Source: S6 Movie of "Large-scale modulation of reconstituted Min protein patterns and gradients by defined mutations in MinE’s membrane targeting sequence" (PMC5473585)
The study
The authors rebuild the E. coli MinD/MinE system from purified proteins, without living cells, on flat lipid membranes and in cell-shaped chambers. MinD binds the membrane in its ATP-bound form; MinE stimulates MinD's ATPase, which releases MinD. They test what MinE's own membrane targeting sequence does by mutating or removing it.

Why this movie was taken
It is one of several films of the mutant MinE L3E (leucine 3 replaced by glutamate, which impairs MinE's membrane binding) in rod-shaped PDMS microcompartments lined with a bilayer of E. coli polar lipids. The outline seen is a chamber, not a bacterium. Chambers are 35 µm long, 10 µm wide and 10 µm deep, and look smaller in lower planes. The signal is eGFP-MinD (20% of the MinD); MinE is not labelled. 1 µM MinD, 1 µM MinE L3E, with ATP. Single-panel confocal time-lapse, 121 frames over 4 min (about 2 s apart, calculated). Scale bar 5 µm.

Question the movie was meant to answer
How is MinD distributed along the chamber, and does this change over time, when MinE carries the L3E mutation?

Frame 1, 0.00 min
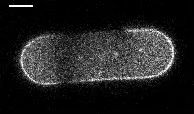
MinD and MinE are working here without a cell, fuelled by ATP, in a chamber whose lipid bilayer stands in for the bacterial inner membrane. MinD-ATP dimerises, inserts its amphipathic helix into the bilayer and recruits more MinD. MinE binds this MinD, triggers ATP hydrolysis and sends MinD back into solution, where it must exchange nucleotide before rebinding. In E. coli and in similar chambers with wild-type MinE, this cycle carries MinD from pole to pole. Wild-type MinE can also hold on to the membrane through its own targeting sequence and so act on successive MinDs. L3E weakens that hold, so the film asks what pattern remains when MinE depends mainly on MinD to stay at the membrane.

At this moment MinD occupies both poles at once, rather than one. eGFP-MinD lines both end caps, but unequally: one zone stops near its cap, while the other runs far along one long wall. Most of the opposite wall, and a short stretch between the zones, carry little MinD. The weaker interior signal is probably dissolved MinD, perhaps with out-of-focus membrane. A single frame cannot tell a stationary two-pole pattern from an oscillation or wave caught midway; unlabelled MinE L3E cannot be located.

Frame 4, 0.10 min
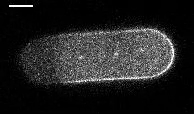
The MinD zone at one pole collapses while the other persists and spreads, so this is a moving pattern and not a stationary two-pole state. MinD leaves the shrinking cap within about 6 s: its rim thins first beside the MinD-poor gap, then the whole cap fades. MinE L3E is probably driving this release by stimulating MinD's ATPase; despite its weakened membrane hold, it can apparently still clear a pole.

Meanwhile MinD remains dense at the opposite cap, and its leading edge advances roughly 3 µm along the well-covered wall toward the emptying pole. MinD also appears, more faintly, along the previously sparse wall. Released MinD that has rebound ATP probably supplies some of this binding, although the film cannot track individual molecules.

The interior darkens with the cap and keeps a fairly distinct boundary, which fast-diffusing protein would blur. I therefore now give more weight to out-of-focus membrane MinD than the first note did. Pole-to-pole oscillation and a travelling wave both remain possible.

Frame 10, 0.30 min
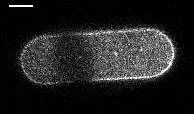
MinD is now rebuilding the pole it had just left while losing ground from the opposite zone, as expected for a pole-to-pole handover. The emptied cap stays poor in MinD until about 0.17 min. MinD keeps advancing along the previously sparse wall and reaches this cap as a faint lining by about 0.20 min; only then does a MinD-poor band deepen behind it. The rim becomes continuous around the cap by 0.30 min. The large zone's advance has reversed on the brighter wall, where its edge retreats roughly 6 µm in 12 s toward the far cap, which remains dense.

The band opens on the brighter wall first, and the other wall breaks only near the end. Part of the new cap zone is therefore probably the tip of the advancing zone, cut off as the band opened. MinE L3E is probably concentrated at the retreating edge, releasing MinD faster than it rebinds, and some of that MinD, after reloading ATP, probably adds to the new cap zone.

Sharp interior boundaries move with the wall edges, strengthening the case for out-of-focus membrane MinD. Oscillation is now favoured over a circling wave, but the far cap has yet to clear.

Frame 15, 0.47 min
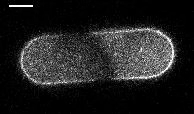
The handover to the rebuilding pole continues: MinD release at the old zone's edge is matched by binding at the new one. In 10 s the old zone retreats about 4-5 µm along the brighter wall and 3 µm along the other. On the brighter wall that is close to its earlier pace of about 0.5 µm/s. Its far cap stays dense. Meanwhile the new cap's rim strengthens and extends along the brighter wall to about mid-chamber.

On that wall the MinD-poor gap now travels and narrows, because MinD rebinds close behind the retreating edge. MinE L3E release therefore probably outpaces binding only in a narrow strip, perhaps where MinE is dense relative to MinD. On the opposite wall the new zone barely extends, so the gap widens and the interior boundary slants.

The interior behind the trough also brightens. Fast-mixing dissolved MinD could not keep this trough sharp, so much of the gain is probably membrane-bound. The lopsidedness leaves a wave component possible within the oscillation; the far cap's clearing remains the test.

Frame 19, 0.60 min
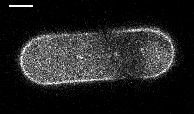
MinD release is now closing in on the far cap as the new zone takes over more than half the chamber, so the handover is well advanced but unfinished. Along the wall where rebinding led, the old zone retreats roughly 6 µm in 8 s, faster than before, and the new front follows by about 4-5 µm. On the opposite wall the old edge retreats only about 4 µm, but the new zone catches up, growing a faint rim to near mid-chamber. MinD binding there was delayed rather than blocked.

The old zone's interior signal shrinks toward the cap while its slower wall stays bright beside a darkened interior. This again points to out-of-focus membrane clearing at its own pace rather than to dissolved MinD. MinE L3E probably still drives this release, with local differences in the MinE-to-MinD ratio perhaps skewing the edge. The far cap's rim looks somewhat weaker but remains continuous, so the test of full oscillation is still open.

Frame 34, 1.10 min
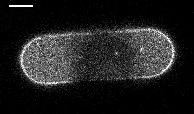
MinD has completed the handover and the reverse one is under way, which favours repeated pole-to-pole oscillation over a circling wave. MinD release reaches the far cap at about 0.67 min, but clears only part of it. One side loses about three quarters of its rim signal. On the cap's other side and the adjoining wall, a stretch of roughly 11 µm keeps most of its MinD, although the interior just beside it darkens by about half. MinD there is probably exchanging little with the cycle, perhaps held by a local feature of the bilayer or chamber. By 0.77 min the advancing zone spans nearly the whole chamber.

From about 0.87 min, MinD thins near mid-chamber on one wall. The trough widens while the depleted side of the far cap regains its rim, so this cap's new zone was probably partly split off from the advancing front rather than seeded separately. The opposite zone retreats about 7 µm in 14 s on that wall; the other wall thins later and stays patchy.

MinE L3E probably accumulates on the extended MinD zone until release wins. Successive cap losses lie roughly 0.6 min apart, suggesting a period near 1.2 min.

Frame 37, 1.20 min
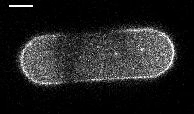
MinD is now moving into the reverse handover's second phase: release continues at the old zone while rebinding fills the trough behind it. Along the wall that cleared first, the old edge retreats only about 2 µm in 6 s. On the lagging wall it retreats roughly 6 µm, so the edge is now nearly level across the chamber and MinE L3E release has caught up there.

Rebinding remains lopsided. On the first-cleared wall, a faint, patchy MinD rim strengthens over several micrometres and becomes continuous past mid-chamber. Because it brightens along a stretch, MinD is probably binding from solution onto sparse membrane MinD, rather than sliding along the bilayer. The other wall stays MinD-poor at mid-chamber, perhaps because it was cleared more recently.

The interior trough narrows and shifts toward the old pole, as in the first handover but with the poles swapped, further supporting oscillation. That cap, first to empty at 0.10 min, is slightly dimmer but still lined; a period near 1.2 min predicts its loss soon.

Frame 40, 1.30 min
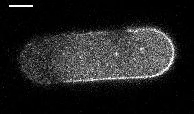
MinE L3E-driven release probably now clears the old pole: MinD leaves this cap on schedule, about 1.2 min after its first collapse near 0.10 min, supporting a regular oscillation. The cap is still lined at 1.23 min, then fades to a faint, broken rim by 1.30 min. As the zone shrinks, MinE may become dense relative to MinD, making the final collapse abrupt. The loss is lopsided: the side joining the formerly lagging wall empties first, so release there has overtaken the other side.

The new zone grows as the cap empties. MinD on the leading wall strengthens and its bright rim extends several micrometres toward the emptied pole, while the opposite cap stays dense. On the other wall, a faint MinD stretch forms near mid-chamber, separated from that cap's zone by a gap, so it probably bound from solution. The cap zone's edge there hardly moves. It lies at the end of the stretch that stayed lined when the rest of this cap lost MinD, so it is probably a fixed boundary rather than a moving front.

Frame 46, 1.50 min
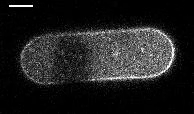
MinD has entered a second cycle: it refills the cap it just left while release begins again in the opposite zone. The cap has almost no rim at 1.33-1.37 min. A faint one then returns and is continuous by 1.50 min, exactly 1.2 min after the same stage at 0.30 min, so the rhythm is holding despite L3E.

MinD first fills the gap on the formerly lagging wall, making a faint rim that reaches the cap by about 1.40 min. Only then does an interior trough open, starting beside the brighter wall and spreading across. Part of the new cap zone was therefore probably split from the advancing front, as at the other pole. The cap's other side fills later, beyond the trough, probably from solution.

On the brighter wall, the dense edge retreats 5-6 µm, mostly after 1.40 min. MinE L3E probably needed time to accumulate there. The other wall remains faintly lined, repeating the first cycle's asymmetry.

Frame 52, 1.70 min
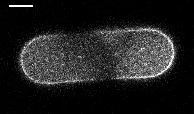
The second cycle's handover is in its mid phase: MinE L3E-driven release outpaces MinD binding at the old zone's edge, while net binding rebuilds the opposite zone. Along the brighter wall the old edge retreats about 5 µm in 12 s. The new zone's faint rim becomes continuous, brightens and reaches mid-chamber, advancing 8-9 µm, so the MinD-poor gap narrows as it travels. Rebinding therefore outruns release here, probably fed by MinD that has reloaded ATP. The refilling cap strengthens and the far cap stays dense.

The other wall lags in a different way. Its faint lining breaks at about 1.57-1.60 min and the old edge then retreats nearly 4 µm, but the new zone barely extends, leaving a wide gap and a slanted interior trough.

This is close to the arrangement at 0.47 min, about 1.2 min earlier, so L3E sustains both the rhythm and its lopsidedness. A slight chamber or bilayer asymmetry could bias each cycle, or the pattern may pass its skew on; the film cannot separate these.

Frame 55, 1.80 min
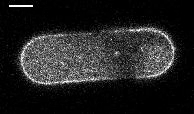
The second handover enters its late phase: MinD binding now holds more than half the chamber, while MinE L3E-driven release probably closes in on the remaining zone. Along the brighter wall the old edge retreats about 4 µm in 6 s, faster than in the previous interval, and the new rim advances by a similar distance. Release also sped up at this stage of the first cycle, perhaps because MinE gathers on a shrinking pool of membrane MinD.

The other wall catches up. A faint MinD lining appears over several micrometres, reaching near mid-chamber by 1.80 min, probably by binding from solution along that stretch. The old zone thins there by roughly 3 µm, but its wall stays bright beside an already darkened interior, so clearing is again uneven.

The far cap is still continuously lined. The arrangement resembles 0.60 min, 1.2 min earlier; if the period holds, this cap should begin losing MinD near 1.87 min.

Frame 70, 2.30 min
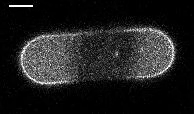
MinD finishes the second handover and begins reversing it, meeting the 1.87 min prediction: far-cap loss recurs 1.2 min after 0.67 min, so MinE L3E sustains a steady oscillation over this span. Loss is again one-sided. By 1.87 min the side joining the leading wall has lost its rim. The other side keeps its MinD almost unchanged, along the same stretch of about 11 µm as in the first cycle and with the same end on the lagging wall, while the interior beside it darkens and recovers. The repeat at one place supports a fixed feature that holds MinD there, rather than slow MinE-driven release.

By 1.97 min the advancing zone lines nearly the whole chamber. The depleted side then regains its rim by 2.07 min as a mid-chamber trough opens, again suggesting that part of the new cap zone is split from the advancing front.

The trough widens mostly through release from the old zone, whose edge retreats nearly 5 µm along the leading wall from 2.13 to 2.30 min, while the new zone strengthens but barely lengthens. The other wall thins later and stays patchy, as at 1.10 min. MinE L3E probably accumulates on the extended zone until release outpaces binding.

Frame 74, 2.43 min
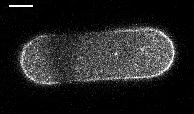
MinD is in the rebinding-dominated phase of the reverse handover: on the leading wall, binding fills the trough faster than MinE L3E-driven release strips the old zone. There a patchy MinD rim appears by 2.33 min and becomes a continuous lining by 2.37-2.40 min, lengthening the new zone by roughly 11 µm, to beyond mid-chamber, in 8 s. Because this stretch brightens almost together, and membrane MinD probably diffuses too slowly to cover it, most of this MinD probably binds from solution. The old edge there retreats only about 3 µm, leaving a narrow gap.

On the lagging wall the balance reverses. Release catches up, taking the old edge back about 7 µm, while the new zone gains only about 2 µm beyond the stretch that stays lined, and the middle stays sparse.

The interior trough narrows and shifts toward the old pole, as at 1.20 min. That cap remains lined but is dimming on the lagging-wall side, which also emptied first last cycle; the 1.2 min period predicts its collapse near 2.5 min.

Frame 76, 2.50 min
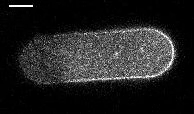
MinD release now empties the old pole on schedule: its cap collapses at about 2.5 min, after equivalent losses near 0.10 and 1.30 min, so MinE L3E has kept a period of about 1.2 min through two full cycles. The cap dims along most of its rim within about 4 s, rather than only being eaten back from its edge. The lagging-wall side goes first and the leading-wall side is still lined at 2.47 min, repeating the earlier skew. MinE has probably become dense relative to MinD throughout this small zone, so release outpaces rebinding almost everywhere at once.

MinD binding meanwhile extends the new zone 3-4 µm along the leading wall. On the lagging wall, a faint, patchy lining appears by 2.50 min over roughly 10 µm, probably bound from solution. Unlike at 1.30 min, it nearly joins the dense far-cap zone, so the earlier gap is not a fixed feature of each cycle.

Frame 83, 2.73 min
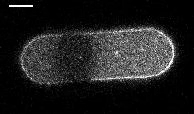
MinD has begun a third cycle: binding rebuilds the pole emptied at about 2.5 min, and release then cuts this new zone off from the old one. The cap stays sparse until 2.57 min. By 2.60 min a faint eGFP-MinD lining along the lagging wall reaches it, with no interior trough yet. By 2.67 min a trough crosses the chamber beside that lined wall, again suggesting that part of the cap zone is severed from the advancing front. The cap's other side fills last, probably from solution.

On the brighter wall, the dense edge retreats only about 1 µm by 2.60 min, then 4-5 µm in 8 s. This delayed switch fits MinE L3E accumulating on MinD until release outpaces binding, although MinE is unseen. The lagging wall thins beside the trough only by 2.73 min, while the far cap stays dense.

The rim becomes continuous at 2.67-2.70 min, after 0.30 and 1.50 min, so both the 1.2 min rhythm and its skew persist.

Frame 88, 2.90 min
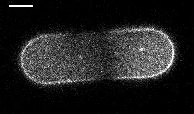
MinD is being transferred between poles for a third time: release leads at the old zone's edge, while net binding builds the new zone behind it. Along the brighter wall the old edge barely moves until 2.77 min, then retreats about 5 µm by 2.90 min. The new rim strengthens and advances roughly 8 µm to near mid-chamber, so the MinD-poor gap narrows as it travels. Binding there probably draws on MinD that has reloaded ATP, where MinE L3E has become sparse.

On the other wall the faint lining breaks at 2.77-2.80 min and the old edge also retreats about 5 µm, but the new zone hardly lengthens. The two walls now lose MinD at similar rates, so the lag lies mainly in rebinding, not release.

The far cap stays dense. The arrangement matches 1.70 min, so rhythm and skew persist; the far cap should begin losing MinD near 3.07 min.

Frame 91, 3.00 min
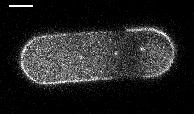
MinD enters the late phase of its third handover: binding spreads past mid-chamber while release closes in on the far cap. Along the brighter wall the old edge retreats about 6 µm in 6 s and the new rim follows by about 5 µm, so the gap keeps travelling.

On the other wall rebinding catches up. A faint MinD lining strengthens over roughly 8 µm to just past mid-chamber, mostly from 2.97 min, and probably binds from solution along that stretch. The old edge there retreats 2-3 µm and stops by 2.97 min, ending abruptly beside an already darkened interior. It stops where MinD also remained through the two earlier far-cap losses. Release has therefore probably reached the end of the stretch that holds MinD, rather than slowed within the normal cycle.

The far cap remains lined but dims on the side joining the brighter wall, which lost MinD first in both earlier cycles. MinE L3E is probably becoming dense relative to MinD there. The arrangement matches 1.80 min, keeping cap loss near 3.07 min plausible.

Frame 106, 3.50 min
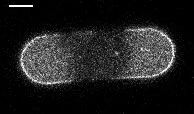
MinD completes its third handover and begins the reverse: far-cap loss at about 3.07 min follows 0.67 and 1.87 min, so the 1.2 min period persists with MinE L3E. Release again strips the side joining the leading wall to about a quarter of its signal, while the same 11 µm stretch on the other side stays lined. By 3.17 min MinD lines nearly the whole chamber, probably leaving less in solution to oppose MinE-driven release.

By 3.27 min the depleted side has regained its rim and a mid-chamber trough is opening beside the leading wall, again separating the new cap zone from the advancing front. The old edge there retreats about 5 µm from 3.33 to 3.50 min. The other wall breaks slightly later, by about 3.37 min, but then clears faster: its dense lining withdraws roughly 9 µm from 3.40 to 3.50 min, leaving faint patches.

On that wall the break opens exactly at the end of the lined stretch, whose edge stays put. Three far-cap losses have now left MinD on the same stretch while the interior beside it cleared, so a fixed local feature, perhaps an altered patch of bilayer or immobile protein, probably holds eGFP-MinD there. The far cap's one-sided loss then need not reflect a difference in MinE's action.

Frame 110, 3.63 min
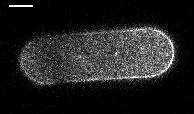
MinD release now collapses the old pole while rebinding fills most of the chamber, so a third full cycle is closing under MinE L3E. The old cap's edge retreats first, and then its whole rim dims within about 4 s after 3.57 min. The lagging-wall side again goes first, leaving a faint, broken lining by 3.63 min. The opposite cap stays dense, so this is local loss rather than bleaching. It comes slightly ahead of the 3.70 min predicted from 2.50 min, so the period remains near 1.2 min.

On the leading wall, a patchy MinD rim becomes continuous, extending the new zone roughly 10 µm, about twice the old edge's retreat. On the lagging wall, the dense edge stays at the border of the persistently lined stretch until 3.57 min. A faint lining then appears over about 10 µm and joins it by 3.63 min, probably bound from solution. The local feature therefore retains MinD on its own side but does not prevent MinD from binding the wall beyond it, where the cycle continues.

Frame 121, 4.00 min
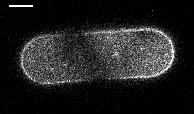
MinD opens a fourth cycle as the film ends: release empties the old pole, binding rebuilds it, and the handover starts again. The cap is nearly bare at 3.70 min. By 3.77-3.80 min a faint MinD lining along the lagging wall nears it, then a trough opens beside the brighter wall and spreads across, again splitting off part of the new cap zone. The rim is essentially continuous by 3.87 min, after 0.30, 1.50 and 2.70 min.

Along the brighter wall, the old edge retreats 8-9 µm from 3.77 to 4.00 min, and from 3.87 min the new rim advances behind it, narrowing the gap to about 6 µm. The lagging wall breaks later, at 3.90-3.93 min, and its gap, about 5 µm wide, hardly moves, so the skew persists too. The far cap remains dense.

Over three full cycles, MinD therefore oscillates between poles every 1.2 min with MinE L3E, apart from one stretch at the far cap that keeps its MinD throughout. MinE's strong membrane hold is evidently not needed for oscillation in this chamber; probably recruitment by MinD suffices, although L3E may retain weak binding and MinE was never visible.

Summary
MinD-ATP binds the bilayer and recruits more MinD. MinE stimulates hydrolysis, and released MinD must reload ATP before rebinding. Here, with MinE L3E, eGFP-MinD oscillates between the chamber's poles for more than three cycles. One cap collapses at about 0.10, 1.30, 2.50 and 3.63 min, the opposite cap partly at about 0.67, 1.87 and 3.07 min, giving a period of 1.2 min.

Each handover follows the same course. The MinD zone extends over most of the chamber, then a MinD-poor trough opens within it and leaves a separate zone at the recently depleted pole. The old zone retreats as MinD binds behind it, until release reaches its cap. MinE L3E probably accumulates on the extended zone until release exceeds binding, while MinD that has reloaded ATP rebinds where MinE is sparse. MinE is unlabelled, so its movements are inferred.

One stretch of about 11 µm, on one side of the far cap and the adjoining wall, never joins the cycle. Its MinD varies little while the interior beside it clears and refills, so a local feature probably holds MinD there. Elsewhere the two long walls still change out of step. At 4.00 min another handover is in progress.

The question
MinD usually occupies two polar zones of unequal, changing length, separated by a moving trough; briefly, one zone lines nearly the whole chamber. The longer zone alternates between poles every 1.2 min or so. At 1.10 min the trough lies toward one pole; by 1.80 min the other zone is short; at 2.73 and 4.00 min the first pole is being rebuilt again. Averaged over three cycles, the walls at mid-chamber carry about a fifth to a quarter less eGFP-MinD signal than the cap that clears fully.

The movie clearly answers the question for this chamber. In the paper's wild-type film, MinD also moves from pole to pole, but more slowly (about 2.2 min), with both caps lined for less of the time and every part of the rim clearing. In other L3E chambers at the same concentrations MinD rotates or forms travelling waves, so oscillation is not the only outcome. L3E may retain weak membrane binding, so the film does not show that this binding is dispensable; in similar chambers, deleting the targeting sequence severely disturbed stable oscillation (PMC4215534).

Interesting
1. The new cap zone is partly split from the advancing front: lining nears the cap before the trough opens (0.20, 1.40, 2.60, 3.77 min). The order is fairly certain, its role is not. Faster imaging, bleaching the front before it splits and labelled MinE would test it.

2. The lined stretch at the far cap explains why that cap never fully clears. An altered patch of bilayer or immobile protein may hold eGFP-MinD. The persistence is clear, the cause unknown. Bleaching the stretch, labelling the lipid and labelling MinE would separate immobile from exchanging MinD.

3. The walls stay out of step beyond that stretch: the trough opens first beside the same wall at each pole. The lined stretch or another chamber asymmetry may bias the cycle, or the pattern may carry its skew forward. The skew is clear, the cause unknown. Many chambers, three-dimensional imaging and restarting the oscillation in one chamber would test this.

